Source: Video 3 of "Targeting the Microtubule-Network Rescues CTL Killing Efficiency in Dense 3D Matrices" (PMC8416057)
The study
The authors embed activated primary human CD8+ T cells (cytotoxic T lymphocytes, CTLs) in 3D bovine type I collagen gels of different concentrations, and measure how the cells move and how well they kill tumour cells.

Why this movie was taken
It is one of three matching movies, at 2, 4 and 5 mg/ml collagen; this one should be 5 mg/ml, the highest. No drug is mentioned. Nuclei are labelled by overexpressed Histone 2B-GFP (green). Light-sheet microscopy, 20× objective, 37°C, one volume every 30 s for 30 min. The view is a 3D rendering in a perspective box. Coloured lines are tracks of nuclei from Imaris spot tracking, coloured by time (bar and clock at lower right); whole tracks are already drawn in the first frame. The small white square is not explained. Scale bar 40 µm.

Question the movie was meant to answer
How do CTLs move through collagen of this concentration, in distance, speed and directness, over 30 min?

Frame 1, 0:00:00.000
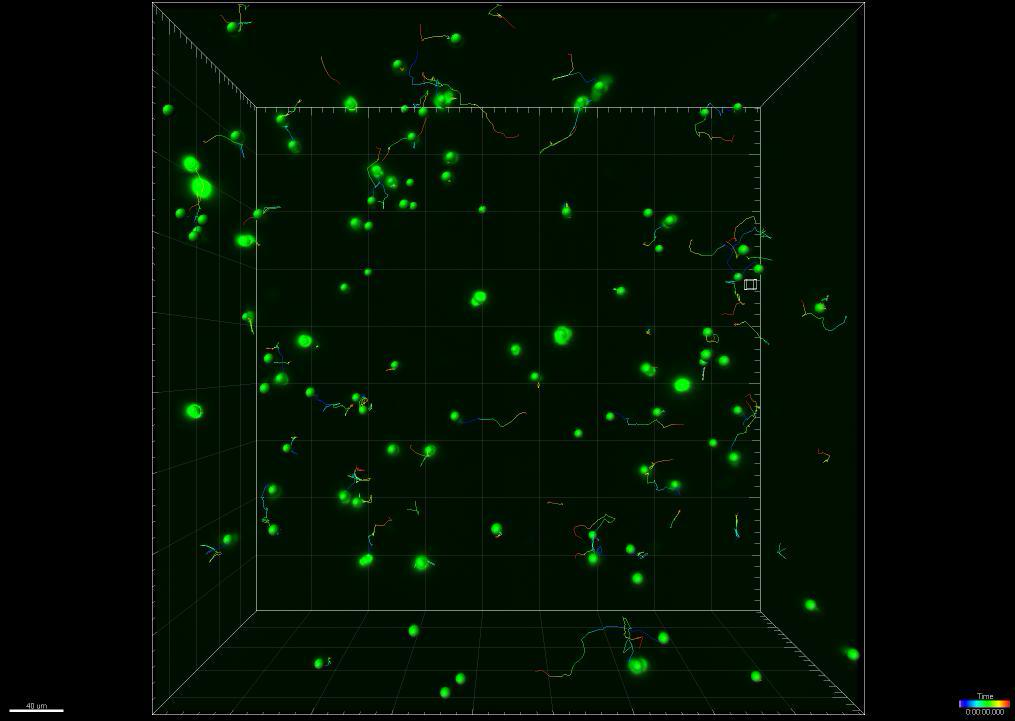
Activated human CD8+ T cells are suspended in a 3D mesh of type I collagen, probably at 5 mg/ml, where each cell must find or open gaps between fibres to search for targets. In other work, T cells in such matrices crawl in an amoeboid way: actin or blebs push the front into pores and myosin contracts the cell, with little matrix digestion. How much adhesion they need is debated; human CD8+ T cells moved faster in collagen-coated than in inert microgels (PMC12994749). The nucleus, the bulkiest and stiffest part, often limits passage, as shown for tumour cells in collagen (PMC6627020), so a denser gel with smaller pores should slow or redirect cells. H2B-GFP marks chromatin, so the movie reports where nuclei go, while cell bodies and fibres stay unseen.

At time zero the cells are scattered through the gel, mostly singly, with a few close groups. Most nuclei look compact and round, without obvious squeezing at this resolution; the larger, brighter ones may be nearer the viewer or express more reporter.

The tracks, drawn in advance, indicate a mixed population. A few cells will travel several tens of micrometres on fairly direct paths, others turn back or coil locally, and many nuclei have only a stub or no visible track. Those cells may be confined by the mesh, intrinsically non-motile or damaged, or simply left out of the displayed tracks.

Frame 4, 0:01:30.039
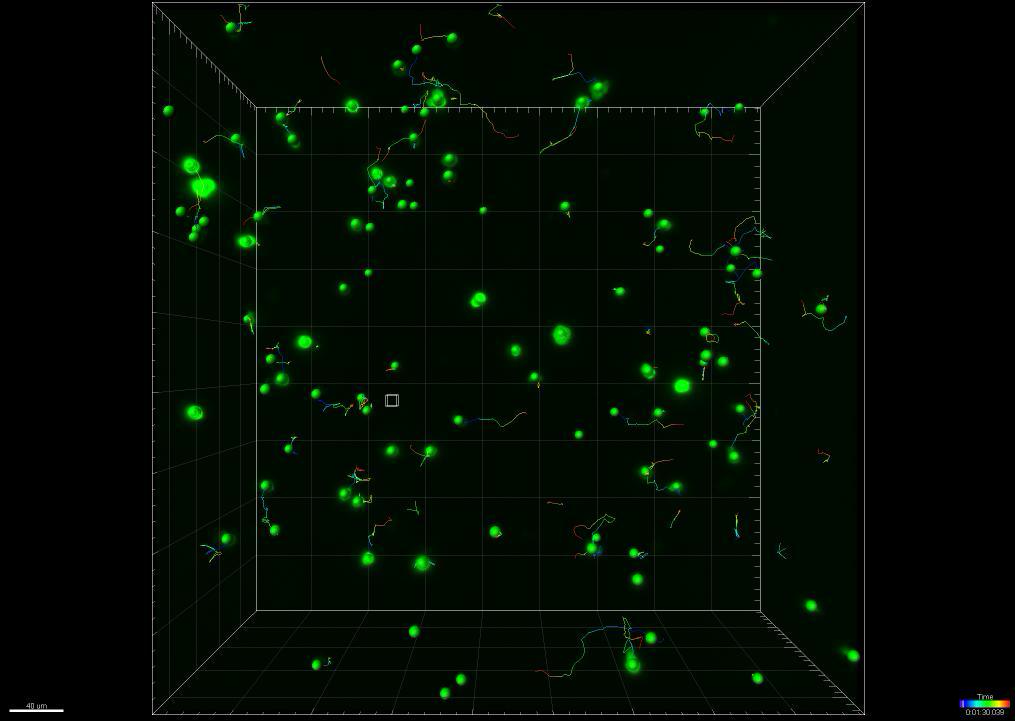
A minority of the CTLs are already crawling while most hold position. The movers shift their nuclei roughly 5 to 9 µm in 90 s in this projection, about 3 to 6 µm/min, with perspective making this approximate. Examples are the cell near the front of the floor and several at the right edge. The floor cell creeps for the first minute, then covers most of its distance in the last 30 s. Such a stall and jump would fit a nucleus waiting at a tight pore until the rear contracts, though the fibres are unseen.

One nucleus near the floor looks elongated or two-lobed, then rounds up by 1:30. It may be squeezing through a gap, or two nuclei may overlap along the view. Near the top, a nucleus becomes visible on the early part of a track, probably a cell entering the imaged volume.

Most other nuclei barely move, so slow or arrested cells dominate this interval; confinement and intrinsic inactivity remain indistinguishable.

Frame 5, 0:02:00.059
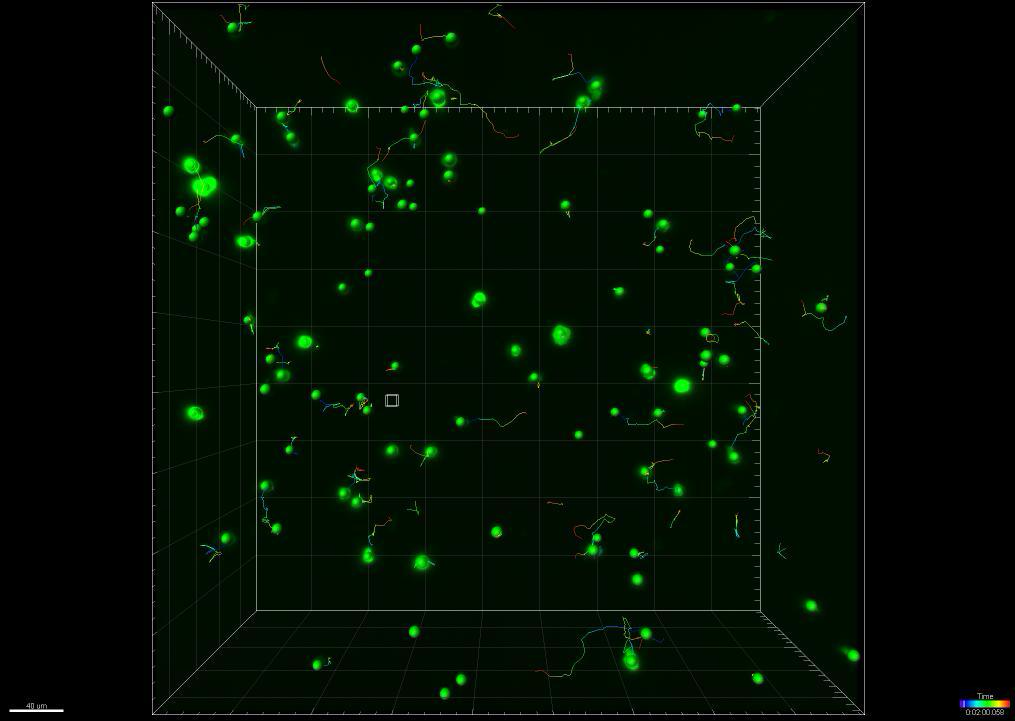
The same minority of CTLs keeps crawling while the rest of the population stays put. The fastest is the floor cell that surged before 1:30: its nucleus advances another 5 µm or so in 30 s, roughly 10 µm/min in projection, again along its track. The surge therefore lasted beyond a single step, which fits a cell that has cleared a tight spot or entered a more open path between fibres, though the collagen is unseen.

Slower movers advance about 2 to 4 µm, including a cell in the left cluster and several at the right edge. Near the lower left, one nucleus shifts slightly along its track and now looks drawn out in that direction. Squeezing through a pore would do this, but an overlapping second nucleus could look the same.

Most nuclei shift no more than frame-to-frame jitter. Arrest over two minutes does not separate trapped cells from pausing ones, since T cells in other gels alternate runs and pauses.

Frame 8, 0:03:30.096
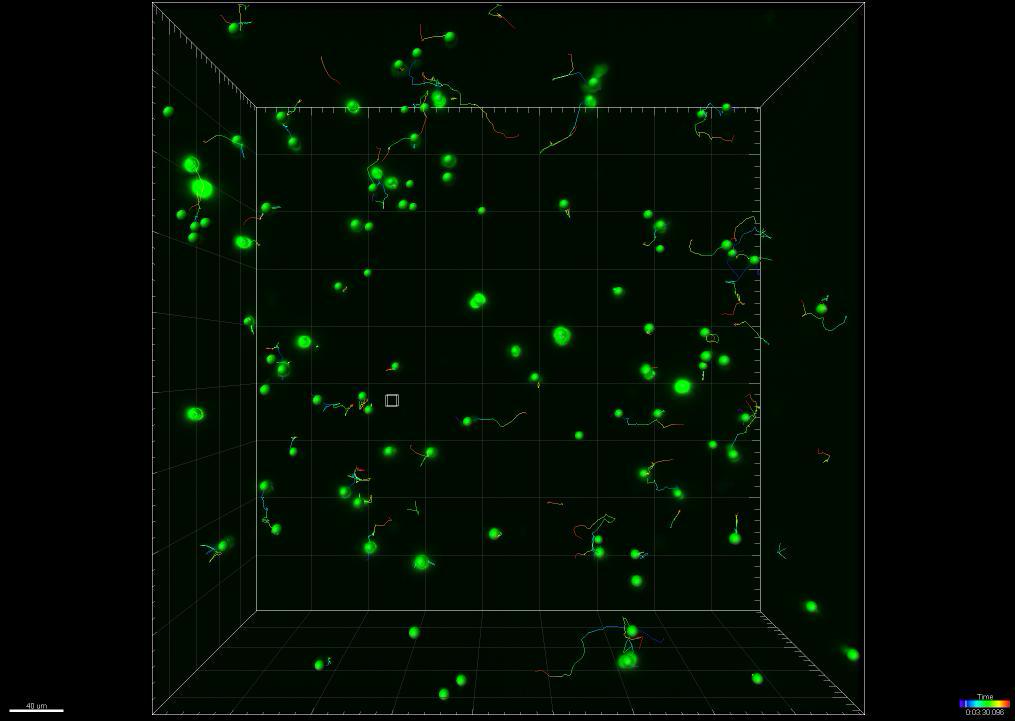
The moving CTLs advance in bursts, while most of the population still holds position. The fast floor cell covers about 10 µm in 90 s, but slows midway before picking up again. Two others, one near the middle of the gel and one by the left wall, barely move for a minute and then jump roughly 4 to 6 µm in the last 30 s. This stop-and-go rhythm fits nuclei waiting at narrow pores, but cycles of cell polarity could also produce it.

The drawn-out nucleus at lower left moves about 5 µm along its track in the first 30 s and then looks rounder. That sequence favours a nucleus squeezing through a gap and recoiling, and weakens the overlap explanation, though a hidden second nucleus remains possible.

Two nuclei appear abruptly on existing tracks by 3:00, probably by crossing the depth limit of the imaged volume; slight drift could contribute. Cells first seen late therefore cannot be counted as newly activated movers.

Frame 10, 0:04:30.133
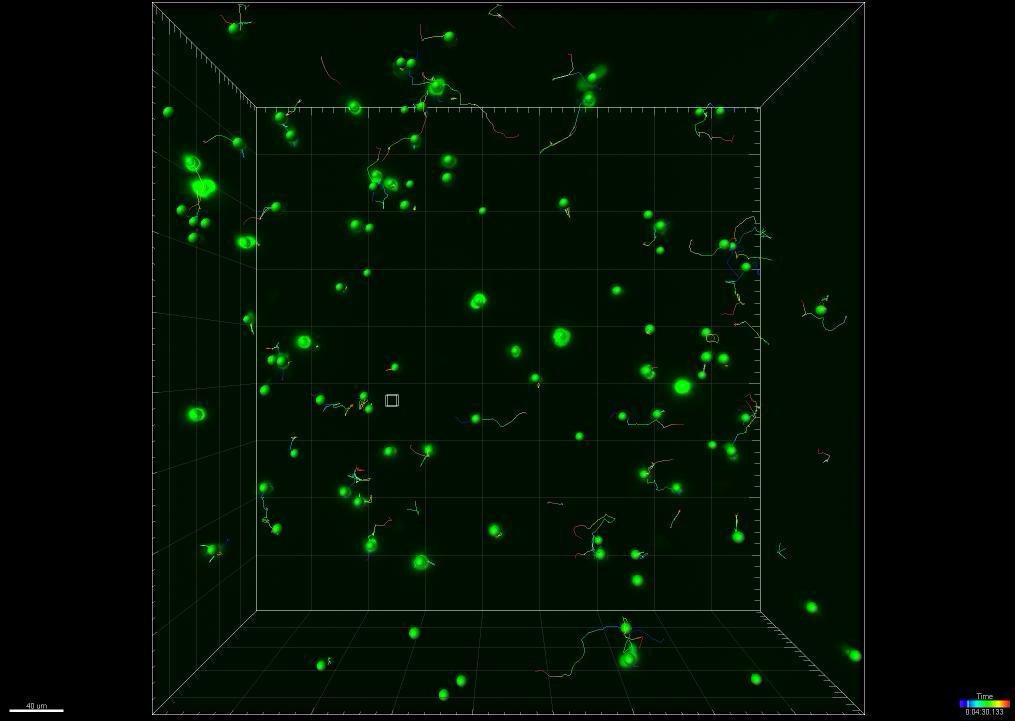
The motile CTLs alternate short runs with pauses, and each keeps its own schedule. The cell near the middle of the gel that had started to jump covers another 5 µm by 4:00, then nearly halts. Cells by the left wall, at lower left and near the top behave similarly, moving roughly 6 to 8 µm and then pausing. A right-edge cell does the reverse, holding still before shifting about 8 µm in the last 30 s. Their differing directions argue against gel drift. Peak rates of roughly 10 to 15 µm/min in projection suggest that pauses, more than slow crawling, limit net travel. The floor cell slows too.

Near the top, a nucleus looks drawn out, then compact about 8 µm farther on, consistent with passage through a gap, though overlapping nuclei could mimic this. One small nucleus in the upper left disappears, probably by leaving the imaged depth or being hidden; nothing shows death. Most other cells stay put.

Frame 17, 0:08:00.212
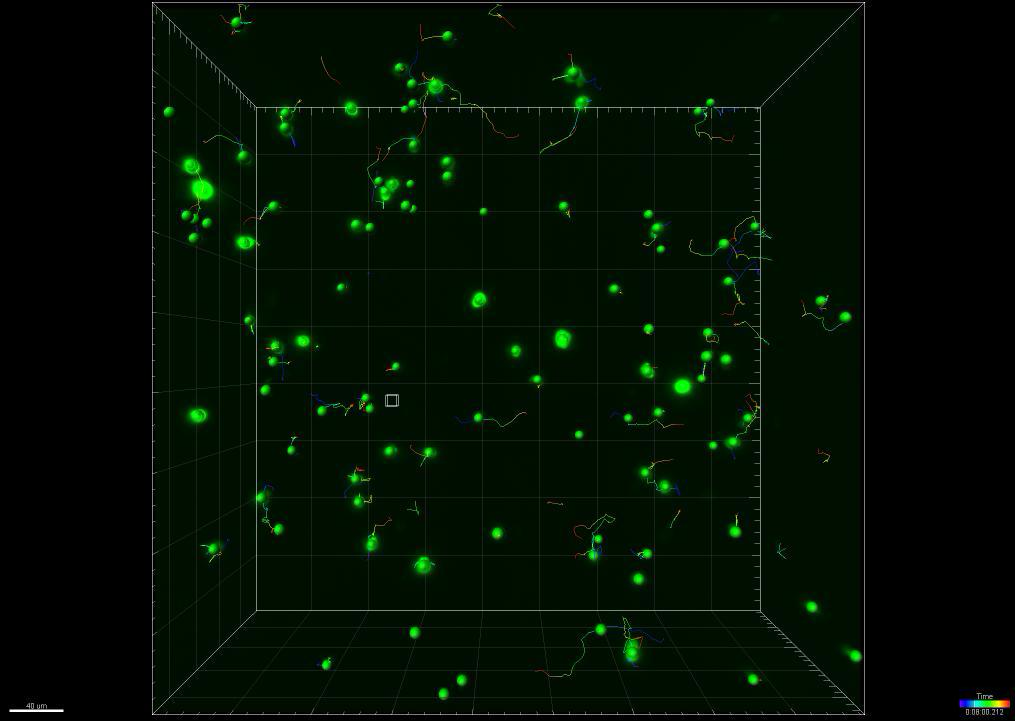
The motile CTLs keep switching between arrest and runs, and the pauses now last minutes. The floor cell holds until about 6:00, then resumes along its track and covers roughly 19 µm by 8:00, about 9 µm/min in projection. The mid-gel cell that halted earlier creeps only about 2 µm, although its track shows a long run still to come. Stillness is therefore not proof of permanent trapping; either a tight pore or a loss of front-rear polarity could hold such a cell.

At the right edge, two neighbouring cells travel about 17 and 23 µm in opposite directions, arguing against a shared cue or drift. Near the top, a dim, V-shaped signal gives way to a compact nucleus farther along its track, fitting deformation around an obstacle or overlapping nuclei.

One small upper-left nucleus vanishes, returns in the same place and vanishes again, supporting visibility loss at the depth limit over death. Most other cells barely move.

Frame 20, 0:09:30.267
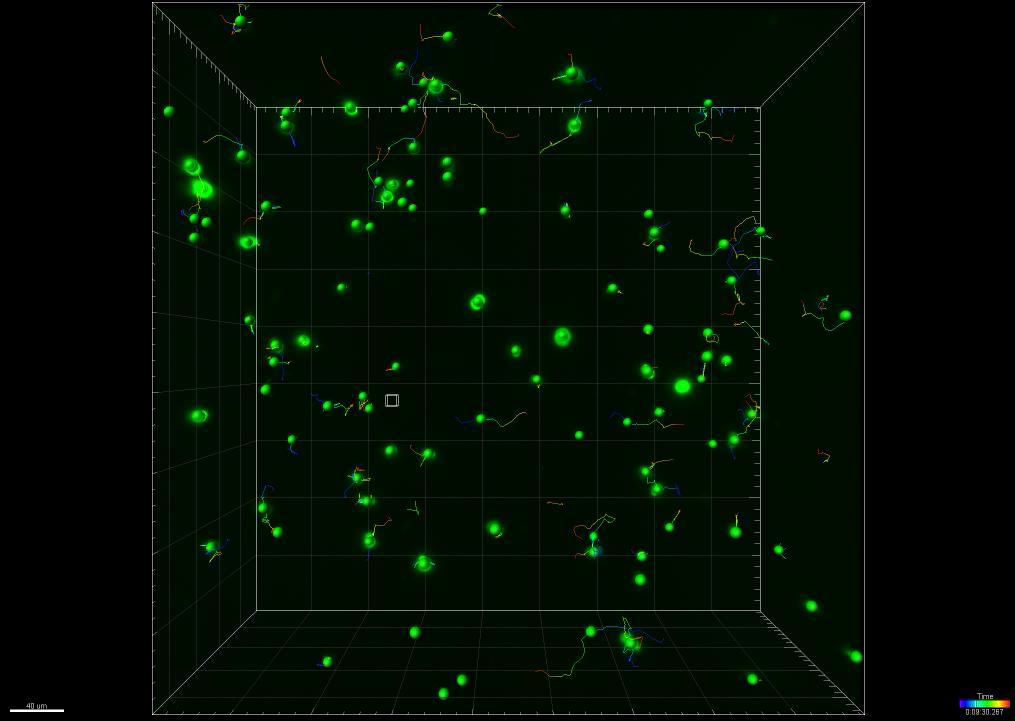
The CTLs remain mostly arrested, but one near the top of the gel gives the clearest sign yet of a nucleus negotiating a constriction. It creeps only a few micrometres until 8:30, stretches into two lobes along its track by 9:00, then is rounder by 9:30. It ends about 17 µm from its start in projection, with most of that gained in the last minute. Stall, elongation, advance and rounding up fit a nucleus squeezing through a pore; in tumour cells in collagen, such recoil brings a burst of speed (PMC6627020). Rear contraction may drive it, though neither fibres nor myosin are visible and a brief overlap cannot be excluded.

The other nucleus near the top hardly moves meanwhile, so this is not gel drift. Toward the lower left, a cell creeps for a minute, then jumps about 8 µm. The floor cell has slowed to a creep of roughly 5 µm/min, and the mid-gel cell still gains only about 2 µm, so its pause continues.

One nucleus near the right wall vanishes, while another at lower right appears, disappears and returns, again pointing to the depth limit rather than death or activation.

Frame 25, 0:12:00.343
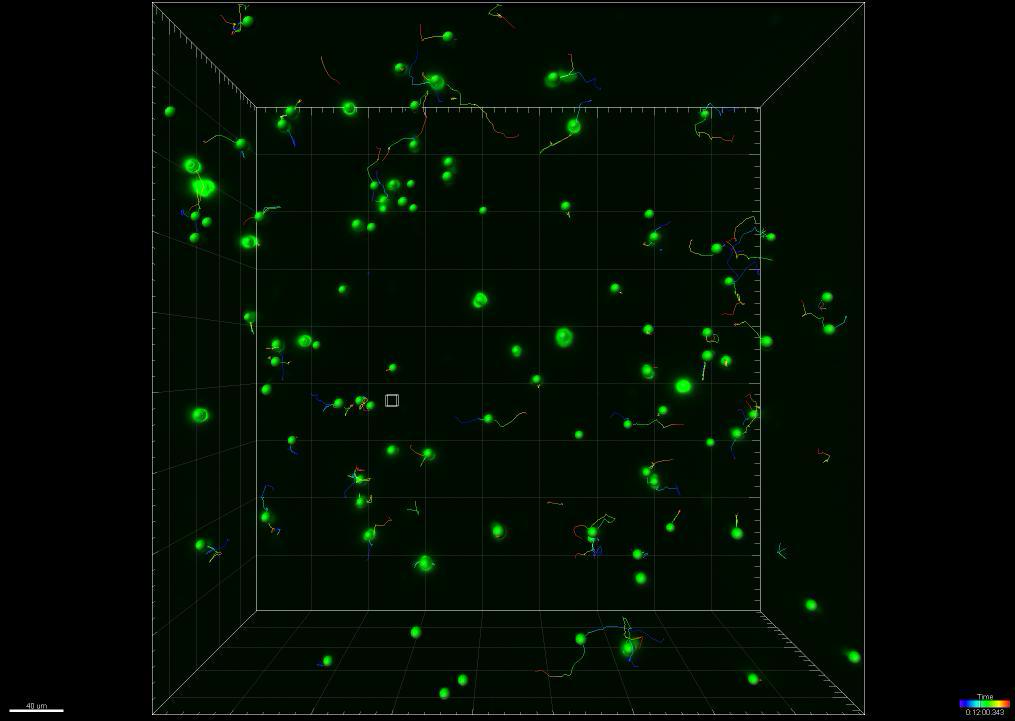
The motile CTLs continue to trade runs for pauses, and a cell that had been nearly stationary for minutes now restarts. The mid-gel cell gains about 6 µm, mostly after 10:30, showing that its arrest was reversible. The floor cell stalls from about 10:00 to 11:00, then resumes at roughly 6 µm/min in projection. Near the right wall, a cell moves about 11 µm in the first minute, then nearly stops. Local pores or independent polarity cycles could set these unsynchronised rhythms.

Near the top, a nuclear signal stretches, then a compact part moves about 14 µm along the track while a diffuse patch stays behind. Squeezing remains possible, but the persistent patch makes a second, overlapping nucleus more likely here.

In the lower middle, a brighter nucleus closes on a smaller one, overlaps it around 11:00 and by 11:30 appears on its far side. It probably passes its neighbour, in the same gap or at another depth. A lower-right nucleus vanishes, returns displaced about 7 µm and vanishes again, suggesting a live cell moving at the depth limit. Most others hold still.

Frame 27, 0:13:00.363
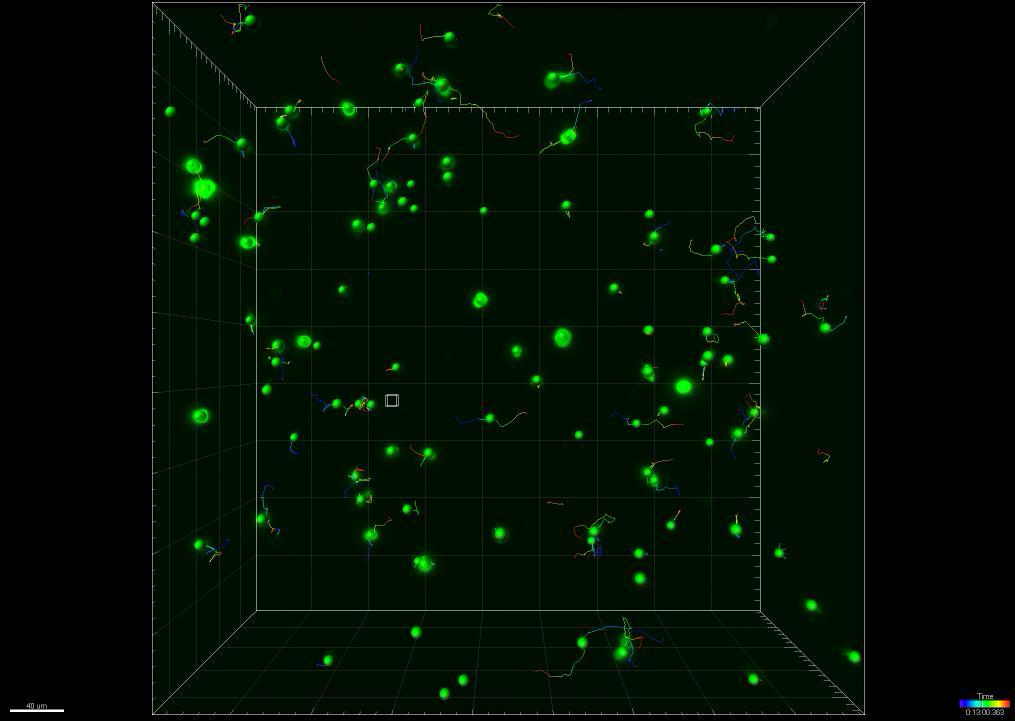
The CTL population stays mostly arrested, with movers still running in short bouts and pausing again. The mid-gel cell that had restarted gains barely 1 to 2 µm, and the floor cell slows to about 3 µm/min in projection, so restarting does not guarantee sustained travel. A cell to the mid-gel cell's right covers about 6 µm along its track, mostly in the first 30 s.

In the upper part of the gel, the cell whose nucleus stretched and rounded up around 9:00 to 9:30 now runs again after resting since about 10:30. This large bright nucleus moves about 8 µm, faster in the second half, and ends drawn out along its track. This fits entry into another narrow gap, pulled or pushed by the actomyosin cortex, but recoil has not yet been seen this time. A floor nucleus near the crawling floor cell shifts mainly in the first 30 s, leaving a diffuse patch behind, so overlap is as likely as squeezing.

Three nuclei appear by 13:00, two toward the right and one at lower left, while another at the far right disappears, probably by crossing the imaged depth limit.

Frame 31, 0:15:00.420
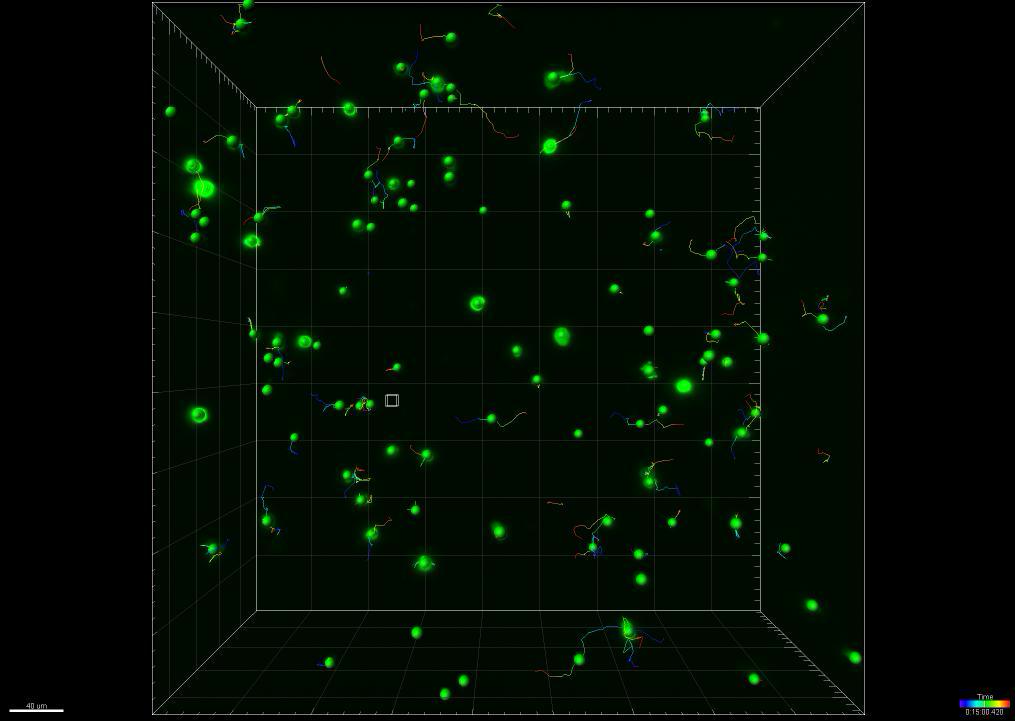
The CTLs still trade runs for arrests, and the large bright nucleus in the upper gel now supplies the recoil that was missing. Drawn out at 13:00, it rounds up, stretches again along its track by 14:00, then ends compact at 15:00, having moved about 16 µm in projection. Repeated stretch and recoil during forward travel fits a nucleus passing successive narrow gaps, probably driven by actomyosin contraction, though the fibres are unseen.

Other cells keep their own schedules. A lower-left cell barely moves for a minute, then speeds up and jumps about 5 to 7 µm in the last 30 s. The floor cell and its neighbour start fastest and stay in motion, covering about 13 and 17 µm, so here the floor cell makes a sustained run. By the left wall, a cell steps about 10 µm along a short track. The mid-gel cell moves only a few micrometres.

In the lower middle, the nucleus that had overtaken its neighbour runs about 12 µm farther away, so any encounter was brief. Nuclei appearing near the top and left, and one flickering at far right, probably mark the imaged depth limit.

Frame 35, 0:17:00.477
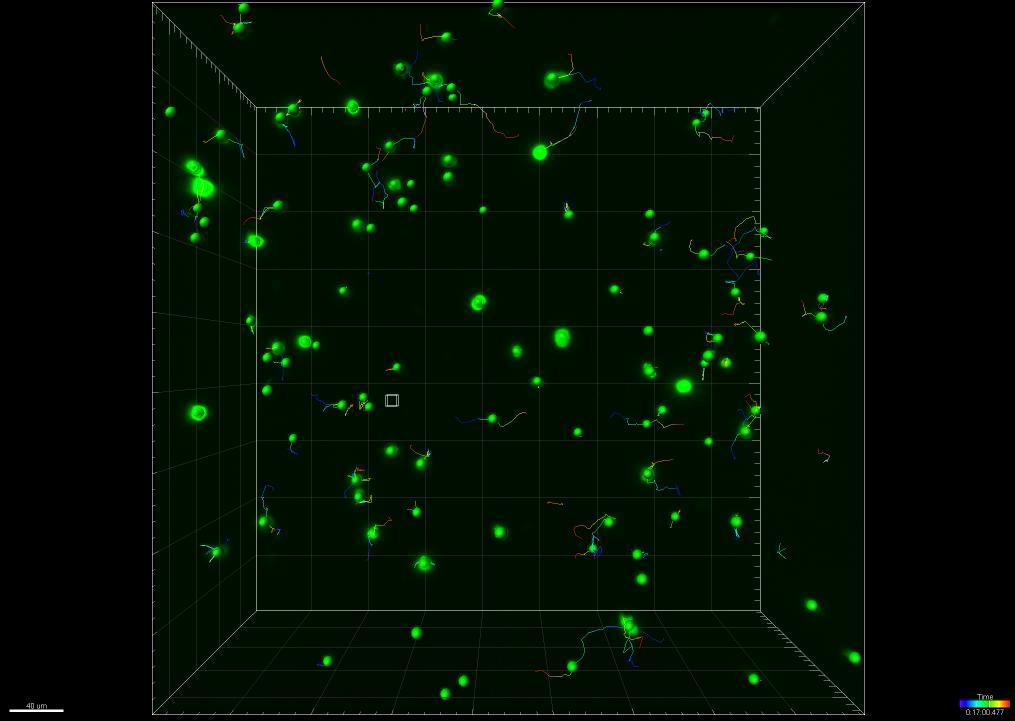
The motile CTLs keep switching between runs and arrests, and the large bright nucleus in the upper gel now shows that clearing a narrow gap need not lead to free travel. It stretches into two lobes by 15:30, rounds up by 16:00 about 9 µm farther along its track, then stops for the last minute. The next pore may be too tight, or the cell may have lost its front-rear polarity; the unlabelled collagen cannot decide.

A cell by the left wall does the opposite, creeping for a minute, then running about 15 µm in the next. The late part of its track lies behind it, so it will probably turn back and lose most of this gain. Reversals thus limit net search distance along with pauses. A lower-left cell jumps roughly 9 µm in 30 s and halts, the floor cell slows to a near stop, and the mid-gel cell stays arrested.

Nuclei appearing at the top and far right, and others vanishing, probably cross the depth limit.

